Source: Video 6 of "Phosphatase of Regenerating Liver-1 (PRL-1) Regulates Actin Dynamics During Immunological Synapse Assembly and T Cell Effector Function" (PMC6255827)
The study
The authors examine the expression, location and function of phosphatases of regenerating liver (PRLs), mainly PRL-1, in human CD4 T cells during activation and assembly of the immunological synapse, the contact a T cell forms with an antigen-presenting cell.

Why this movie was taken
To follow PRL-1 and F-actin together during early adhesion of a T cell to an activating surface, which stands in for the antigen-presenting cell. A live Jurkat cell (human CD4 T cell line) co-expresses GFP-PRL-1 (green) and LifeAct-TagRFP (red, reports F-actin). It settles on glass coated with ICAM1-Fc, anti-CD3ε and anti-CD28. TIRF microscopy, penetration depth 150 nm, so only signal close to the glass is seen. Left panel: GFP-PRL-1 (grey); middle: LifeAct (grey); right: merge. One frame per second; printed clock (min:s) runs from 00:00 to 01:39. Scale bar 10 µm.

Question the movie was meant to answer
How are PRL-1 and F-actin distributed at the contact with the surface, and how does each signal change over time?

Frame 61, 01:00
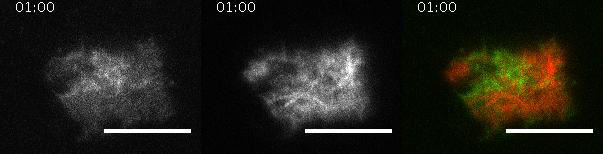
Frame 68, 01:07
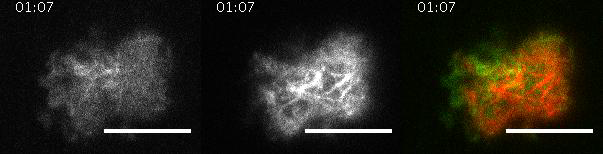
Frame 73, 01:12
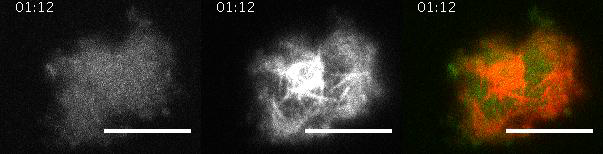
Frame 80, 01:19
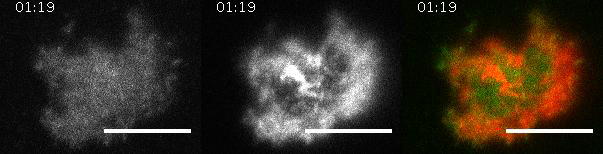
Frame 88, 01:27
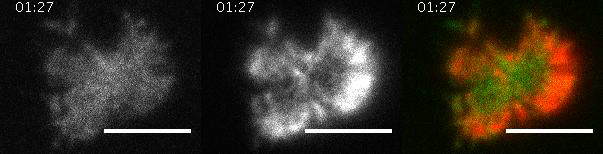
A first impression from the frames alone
The central platform seems to grow around an actin-poor core that was already there, rather than hollowing from a uniform patch. Seen: at 01:07 a small loop of F-actin sits beside the thick central bundle, enclosing a dimmer spot. A dim spot lies at nearly the same place at 01:10, 01:12 and 01:13, and becomes the hole of the broken loop at 01:16. My earlier notes treated hollowing as new disassembly starting at 01:12. A core that stays in place suggests actin assembled around a fixed object or site, and that this site then widened. Inference: possible cores are a vesicle or membrane invagination, a raised membrane pocket, a podosome-like adhesion or a local actin-inhibiting site. A micron-scale actin collar lasting about 10 s in the centre of a Jurkat contact is not explained by the background.

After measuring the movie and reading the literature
The early actin gap fills before hollowing
In this one T cell, the actin-poor gap seen before the bright central actin patch fills in, and the later hole first appears about 1 µm away and drifts to nearly the same place, so the patch did not grow around a fixed core.

First, what could not be tested: no unclipped data, membrane dye or vesicle marker is available, and this is one event in one cell. The identity of any core and the cause of hollowing remain untested.

The first reader's end points are real. At 01:06-01:09 a gap of 0.7-0.8 µm is enclosed beside the central bundle. At 01:16-01:18 a larger hole lies only about 0.35 µm from it. The claim that one dim spot stayed in place between them fails.

As the platform assembles, the first gap fills. Its LifeAct signal rises from 161 to 221 to 245 over frames 70-72, and at frame 72 it is 14 levels brighter than its surround (interval 7 to 20). The dim spot at 01:10-01:11 is another gap 1.1 µm to the left, which coexists with the first at frame 70, separated by a brighter bridge. The final hole appears at 01:12 near that second gap and slides right 0.8 µm in 5 s, arriving near the first gap's position by movement. Drift is too small to explain this.

Several measurements limit this reading. Up to 47% of platform pixels are clipped at 01:12. Implanted dips were recovered in all 27 trials, but weakly in some frame-72 cases. The detector also misses the first gap at frames 63 and 66. Only 3-12% of the platform lies so close to an earlier gap, so the agreement in position is mildly unusual. Most important, the second gap at frame 72 and the hole at frame 73 may be one moving gap: the barrier between them is weak. I therefore reject a fixed core, but not a mobile one. The platform was not uniform before hollowing either.

GFP-PRL-1, which is membrane-associated, shows no loss over the late hole (1.01±0.02 of surround, 7 frames) but a slight dip over the early gap (0.96±0.015, 4 frames). This argues against a late raised pocket, by inference.

Video 7, the one other actin movie, showed no central platform or collar in coarse sampling, so the event repeats in 0 of 1.

The source paper plots the platform's rise and fall (Fig 5A); the gaps are not mentioned in what I read, and the Supplementary Fig 5 picture could not be shown. Early actin accumulation followed by central thinning on anti-CD3 glass is known in CTL (PMC4448150), and short-lived mesh clearances in NK cells (PMC5835143). What is left is the detailed path of one hole, which is of low interest.

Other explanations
1) Fixed actin-excluding object (vesicle, invagination, raised pocket, inhibitory site). For: first and last positions agree within 0.35 µm; GFP dips 4% at frames 67-70. Against: site A fills at frame 72; no GFP hole later. About 3%. 2) One mobile gap from site B (01:09) to the final hole. For: weak barrier at frame 72, overlapping noise ranges. Against: 0.84 µm step in one second, then B filled at 239. About 30%, and not exclusive of ordinary mesh dynamics. 3) One gap moving A to B to hole. Against: A and B are separate and simultaneous at frame 70. About 3%. 4) Clipping makes the hole. Against: by frames 77-79 the hole is far below clipping. About 1% for the hole; clipping does limit shape at 72-73. 5) Podosome-like adhesion: untested, no adhesion marker; podosomes have an actin-rich core.

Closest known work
PMC4448150 (opened, passages): Lifeact TIRF of CTL on anti-CD3 glass; actin first accumulates as the cell spreads, then thins in the centre. Same: reporter class, surface type, order of events. Differs: CTL; no micron-scale pore tracking at 1 s in the passages read. PMC5835143 (opened, passages): NK clearances 'continuously appear and disappear on a short timescale' in the actin mesh. Same: short-lived gaps. Differs: mature NK synapse, TIRF-SIM. PMC6898998 (opened, passages): ramified actin network in Jurkat contacts. PMC6917489 (opened, passages): B-cell foci and filaments, most foci under 5 s. PMC4355629 (abstract only). PMC5479650 not available. Left as new: only the detailed path of one hole in one cell.

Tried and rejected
Fixed core by tracking enclosed minima: broken at 71-72. Drift: too small. Saturation hiding a core: 27 of 27 implants recovered, weakest 9 levels. Merge panel as unsaturated copy: follows the same grey values. Figure 5A as a better-scaled copy: no evident hole, low resolution. Raised pocket: no later GFP hole, slight early dip. Fixed-box global minimum: unreliable at frames 67-69, picks the box edge. Collar in Video 7: none seen. Cannot be run here: raw unclipped data, membrane dye, interference reflection, vesicle or adhesion markers.

